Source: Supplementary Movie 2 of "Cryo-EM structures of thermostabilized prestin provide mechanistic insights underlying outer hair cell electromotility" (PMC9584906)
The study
The authors use cryo-EM, electrical recordings from cultured cells and molecular simulations to study prestin, the voltage-driven motor protein in the lateral membrane of cochlear outer hair cells (OHCs), and how anions and the inhibitor salicylate act on it.

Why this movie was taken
It accompanies the part on salicylate, a known inhibitor of OHC motility that acts directly on prestin. OHCs were isolated from wild-type FVB/NJ mice, and 1.5 mM salicylate was added to the bath at time zero. The images are greyscale and look like transmitted light; no fluorescent marker is mentioned. Four separate image panels, each with one or more OHCs, are arranged in two rows on a plain grey background. The printed clock reads hours:minutes:seconds, with a last field that is probably a video frame count, and runs from zero to 1 min 56 s (stated total 116 s). The file has 36 frames, so about 3.3 s per frame if evenly spaced. Scale bar 20 µm.

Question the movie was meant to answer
Does adding salicylate to the bath change the shape or size of isolated OHCs, and if so, how and over what time?

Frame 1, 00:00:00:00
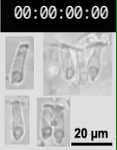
These are mouse outer hair cells, the cochlea's electromotile amplifiers, at the moment salicylate enters the bath, so they serve as the baseline. Each cell is a pressurised cylinder. A stiff cuticular plate, which carries the stereocilia, caps the apex and shows here as a dark band, and the round nucleus sits near the base. The solitary cells are about 20 µm long and 5–6 µm wide. In the larger cluster, the apical plates still appear joined to neighbours, probably as a remnant of the reticular lamina, and another panel holds two cells side by side.

Between apex and nucleus lies the lateral wall, whose membrane is packed with prestin. From other work, prestin binds chloride and changes its area in the membrane with voltage: depolarization compacts it and shortens the cell, while hyperpolarization expands it and lengthens the cell. The cortical actin–spectrin lattice and turgor turn these area changes into axial motion.

Salicylate acts directly on prestin and inhibits this motility. The test is whether it also shifts resting shape, through prestin's area or through turgor and wall stiffness. Transmitted light shows only outlines, not prestin itself. The isolated cells look smooth-walled with basal nuclei and no obvious swelling or blebbing, so they are probably intact and turgid.

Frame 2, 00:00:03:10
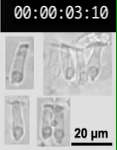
The outer hair cells hold their resting shape through the first three seconds. Each isolated cell keeps its length and width, with the nucleus still at the base and the lateral wall smooth, so turgor and wall tension have not visibly shifted. In the cluster, the plates and the nuclei beneath them also stay in register. A loose refractile body beside the leftmost cells has gone, uncovering faint cell outlines. It was probably carried off by bath flow or moved out of focus, and it is not a hair cell response.

Prestin itself switches within a fraction of a millisecond in other work, so motor speed should not limit a response. The drug must first mix through the bath. Electrical studies also suggest that it acts from the cytoplasmic side, reached mostly by its uncharged acid form crossing the membrane. Delivery is therefore a likely reason for the lack of change, although a response below the resolution of these outlines remains possible.

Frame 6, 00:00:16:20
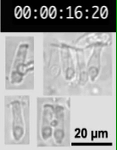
The outer hair cells hold their shape to the eye more than 16 seconds into the exposure, but a very small lengthening may be starting. In most cells the plate sits about 0.05 µm further from the nucleus, roughly twice the frame-to-frame scatter, after no change through 10 s. The refractile bodies now overlapping the upper solitary cell are drifting material: they arrived from one side about 3 s ago, so they are not a bleb or a wall rupture, although they hide its lower wall and prevent a fair judgement of that cell. Their passage shows that the bath is moving, while the cells stay in place.

If the lengthening is real, a lag of 10 seconds or more fits mixing and drug entry better than motor speed. Prestin may already be partly inhibited, because blocking its voltage-driven motion need not change resting length by itself. Full prestin strokes in other work reach only about 4–5% of length, under 1 µm here, so any area change should be sought in fractions of a micrometre.

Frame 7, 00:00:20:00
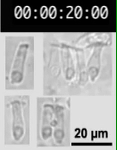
The outer hair cells are starting to lengthen at 20 seconds. In every cell that can be followed, the apical plate now sits 0.05–0.12 µm further from the nucleus than at the start, about half a percent of cell length. The step is too small to catch by eye, but it has the same direction in all four panels, which random variation between frames would not produce. The drifting material has cleared the upper solitary cell, and the wall beneath is smooth and continuous, with the nucleus in its basal position, so it was passing debris rather than a bleb.

The direction is informative. Water uptake or a softened wall under turgor should widen and shorten these cells, because the cortical lattice resists pressure unequally along and around them. Lengthening would instead fit prestin taking up more membrane area, as it does on hyperpolarization in other work, or a small loss of volume. A response that begins only after more than 10 seconds probably reflects drug arrival and entry.

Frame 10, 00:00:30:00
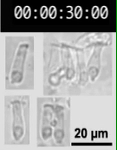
The outer hair cells are lengthening after half a minute in salicylate. The plate-to-nucleus distance has grown by 0.1–0.26 µm, about 1% of cell length, most in the lower solitary cell and least in the upper one. Plates shift apically, and in the cluster and the pair the nuclei also settle slightly toward the base, so the wall between them is extending at both ends. Outside the cells, a bright, rounded body led by a smaller piece entered beside the cluster about 26 s in and now lies over the faint leftmost cell's base, partly hiding its nucleus. Because it arrived from outside, it is drifting material rather than a bleb, and that cell cannot be judged for now.

The direction argues against simple softening. In other work, salicylate lowers outer hair cell lateral wall stiffness, but a softened wall still under turgor should bulge and shorten the cell. Lengthening without a bulge fits a larger prestin area or a small fall in volume better. Inhibition of prestin's voltage-driven motion cannot be judged from these outlines.

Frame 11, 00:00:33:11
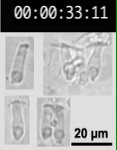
The outer hair cells continue to lengthen slowly at 33 seconds, with plate-to-nucleus distances now about 0.2 µm greater than at the start. The faint leftmost cell of the cluster can be judged again. Its round nucleus has reappeared in its basal position with no bulge around it, and it has lengthened like its neighbours, so the body that hid it left no visible damage. That body and the smaller piece ahead of it have moved about 9 µm in just over 3 seconds and now cover the nucleus and lower shaft of the next middle cell, which confirms drifting material rather than a bleb. That cell cannot be assessed for the moment.

The moving fluid right beside the cells also bears on drug delivery. A molecule as small as salicylate should diffuse across a cell's width in well under a second, so once it is in the local fluid, a thin unstirred layer should not hold it back. The gradual lengthening is therefore more likely paced by mixing across the dish, by entry through the membrane, or by slow relaxation of the wall and cortical lattice.

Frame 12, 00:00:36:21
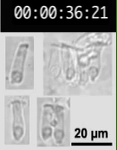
The outer hair cells keep lengthening at about 36 seconds, by a little over 0.2 µm since the start, or slightly more than 1%. The drifting body has moved roughly 8 µm toward the rightmost cell of the cluster, uncovering the middle cell with the clear nucleus. That nucleus is round and basal, and the side walls run straight up to the apical plate, so the cell kept its turgor while it was hidden. The smaller leading piece now covers the rightmost cell's upper wall on the side facing its neighbours, which cannot be judged.

The lengthening suggests what salicylate does to the motor. In structural work, salicylate displaces chloride and has given expanded-like prestin structures (PMC10628124, PMC13277837), and it shifts prestin's operating voltage in the depolarizing direction, so that more motors would sit expanded at a given membrane voltage. Capacitance measurements likewise suggest that prestin occupies more membrane in salicylate than voltage alone can produce (PMC8755724). A larger resting area would lengthen the cell even while its voltage-driven motion is blocked. That is a likely reading here, but outlines alone cannot show prestin's state.

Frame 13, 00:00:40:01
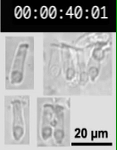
The outer hair cells have lengthened by 0.18–0.32 µm after 40 seconds, about 1–2% of cell length, and the change is still growing. In the lower solitary cell the lateral wall has also drawn in by about 0.15 µm, so its shaft becomes slimmer as it extends, while the other cells show no width change that clears the scatter. The drifting body has moved about 8 µm further and now lies across nearly the full width of the cluster's rightmost cell just below its apical plate. That stretch cannot be judged, but the lower shaft and basal nucleus are clear and smooth, and the middle cells have unbroken walls.

A rounded body this close to a cell apex could be mistaken for a bleb, but its path across several cells rules that out. Net water entry would be expected to widen and shorten these cells, because the cortical lattice resists pressure unequally along and around the cell. The opposite is seen, so swelling is not driving the response.

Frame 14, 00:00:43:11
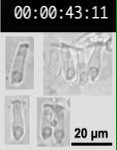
The outer hair cells are still lengthening at 43 seconds, by about 0.3 µm at the median since the start, and the cluster's rightmost cell can now be seen along its whole lateral wall. The drifting body has moved roughly 7 µm on and sits beside this cell's apical plate. Both walls beneath the plate run smoothly down to the round basal nucleus, with no bulge or break, so that stretch is intact.

This subapical wall belongs to the prestin-bearing region, so its unbroken taper suggests that membrane, cortical lattice and turgor are adjusting together rather than failing at one weak point. The lengthening is shared by solitary cells, the pair and cells joined at their plates, which makes a general action on the lateral wall more likely than an accident of one cell's position or focus. Membrane voltage is apparently not controlled here, so the change in resting length cannot reveal whether the motors still respond to voltage.

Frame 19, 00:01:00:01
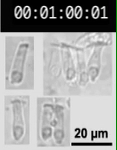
The outer hair cells continue to elongate as the exposure reaches one minute, and the rate is beginning to fall. Plates now sit 0.3–0.5 µm further from their nuclei than at the start, about 2% of cell length, in the upper solitary cell and the side-by-side pair as well as in the lower solitary cell and the cluster. The lower solitary cell is also about 0.15 µm slimmer between plate and nucleus, a narrowing already present by about 40–50 s. A similar change in the cluster's rightmost cell is close to the scatter, and the others keep their width within about 0.05 µm.

The direction matters. A softened wall under unchanged turgor should bulge and shorten the cell, whereas lengthening with little or slight narrowing fits a larger membrane area in the lateral wall, perhaps with some loss of volume. Prestin's share cannot be separated from water movement by outlines alone.

The drifting body left the cluster by about 46 s, and the plate and wall it overlapped are intact. Cells it never touched lengthened too, so contact is an unlikely cause.

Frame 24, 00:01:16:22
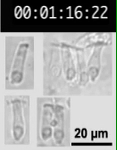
The outer hair cells are still lengthening at 76 seconds, but more slowly. Over the last 16 seconds the median plate-to-nucleus distance has grown by about 0.07 µm, reaching nearly 0.5 µm above the start, or 2–3% of cell length. The rate, roughly 0.1 µm per 10 s between 20 and 40 s, has fallen by about half, as expected for a process approaching a new equilibrium. The lower solitary cell's shaft remains about 0.15 µm slimmer without narrowing further.

The site is mechanically plausible. The stiff plate holds the apex and the nucleus fills the base, so the extension lies in the wall between them, where prestin is concentrated. A cell that lengthens by 3% at constant volume should narrow by only about 1.5%, under 0.1 µm here, so the absence of a visible waist in most cells does not contradict a lengthening. No cell swells or blebs, so gross osmotic damage is not supported. The sharper nucleus in the upper solitary cell is probably focus.

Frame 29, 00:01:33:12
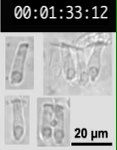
The outer hair cells lengthen only slightly between 76 and 93 seconds, as the response levels off. The median plate-to-nucleus distance gains about 0.05 µm and now stands a little over 0.5 µm above the start. The lower solitary cell's shaft keeps its slight narrowing without a clear further change.

Levelling off suggests a self-limiting response rather than continuing water loss. It would fit a shift of part of the prestin population toward a larger area, since in other recordings bath salicylate half-inhibits the motor at about 1.6 mM (PMC7148382), close to the 1.5 mM used here. A new balance between turgor and cortical tension would look the same.

A bright crescent appears along the basal wall of one cell in the pair, only at the latest moment. It lies beside the nucleus, below the main prestin-bearing wall, and the outline there is not clearly displaced, so it is probably passing material or an optical edge rather than a bleb.

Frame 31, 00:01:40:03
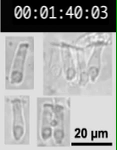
The outer hair cells are close to their final length between 93 and 100 seconds. Plate-to-nucleus distances gain at most a few hundredths of a micrometre, near the scatter, and stand about 0.55 µm above the start at the median, roughly 3% of cell length. The bright crescent beside one cell of the pair was gone within about 3 seconds, leaving a smooth basal wall and a nucleus in place. In other cells, blebs usually take tens of seconds or longer to retract, so this supports passing material or an optical edge.

The plateau also bears on osmotic explanations. If the drug was added without osmotic compensation, 1.5 mM of a salicylate salt would raise bath osmolarity by only about 3 mOsm, roughly 1%, so water loss would be at most about 1% of volume, and drug entering the cells would offset it. That is unlikely to account for a 3% lengthening on its own. An increase in lateral wall area, or a change in its tension, is the more plausible cause.

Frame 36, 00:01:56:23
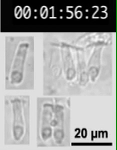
The outer hair cells have reached a plateau: between 100 and 116 seconds no cell lengthens further beyond the scatter, and none has collapsed or ruptured. They end 0.36–0.65 µm longer between plate and nucleus than they began, about 2–3.6% of cell length. The lower solitary cell and the left-hand cell of the pair extended most, and the upper solitary cell and the other cell of the pair least. The lower solitary cell also ends about 3% slimmer, while most others barely change in width.

So the movie shows a small, gradual elongation shared by all the cells. It starts at about 15 to 20 s, is roughly half complete by 43 s and saturates near 97 s. At constant volume, a 3% lengthening needs about 1.5% more wall area, as expected if prestin occupied a larger membrane area. The width change is too small to decide between that and a slight volume loss with little area change. Without untreated or voltage-clamped cells here, prestin's role remains an inference, and inhibition of motility is not tested.

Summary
Outer hair cells are pressurised cylinders: a stiff plate caps the apex, the nucleus lies near the base, and prestin packs the lateral wall between. From other work, prestin's area changes, together with turgor and the cortical lattice, set cell length, and salicylate hinders prestin's switching. Through 10 s no cell changes. A small lengthening then emerges between about 13 and 20 s in every cell that can be followed. Plates move away from nuclei by about 0.3 µm by 43 s, 0.4 µm by 60 s and 0.56 µm (median) by 97 s, after which the length holds to 116 s. Final values are 0.36–0.65 µm, about 2–3.6% of cell length. The lower solitary cell also narrows by about 0.15 µm; width changes elsewhere are near the measurement limit. A bright body crossed the cluster from about 26 to 46 s as debris. No cell visibly blebs, collapses or ruptures.

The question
Yes. After salicylate, isolated outer hair cells elongate slightly and gradually, beginning within about 20 s and saturating by about 100 s. The evidence is the distance from apical plate to nucleus, which grows in all four panels and is easiest to see in the lower solitary cell at 0, 40, 76 and 116 s. Swelling and shortening are not seen. The authors' own figure for this experiment is 3.2 ± 0.7% (n = 11), in line with these cells. Their companion washout movie supports salicylate as the cause: in its four cells, plate and nucleus come closer by about 0.2–1.0 µm within 200 s. Elongation fits prestin shifting toward a larger area. In other work salicylate has given expanded-like prestin structures (PMC10628124, PMC13277837). This movie does not report prestin's state, a small volume or tension change could contribute, and motility is not tested.

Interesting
First, the change lies between plate and nucleus, in the prestin-bearing lateral wall. I am fairly confident of the site, less so that prestin alone drives it. Prestin-null or salicylate-insensitive mutant cells, given the same drug, would test whether prestin is needed.

Second, the response takes over a minute although prestin itself switches in well under a millisecond. Drug mixing and entry, or slow relaxation of the wall, probably set the pace. In the washout movie most cells shorten clearly only after about 100 s, which would fit slow removal of the drug. My confidence is moderate. Fast local perfusion with a tracer dye, while recording length and nonlinear capacitance together, would separate these.

Third, in the cluster the joined plates shift apically by about 0.4 µm, while the nuclei of the left and middle cells move slightly toward the base and 0.3–0.5 µm toward the rightmost cell. Cells tied at their plates may bend or swing as they lengthen, or bath flow may push their free bases. My confidence is low. Drug-free perfusion at matched flow, with focal stacks, would separate these explanations.

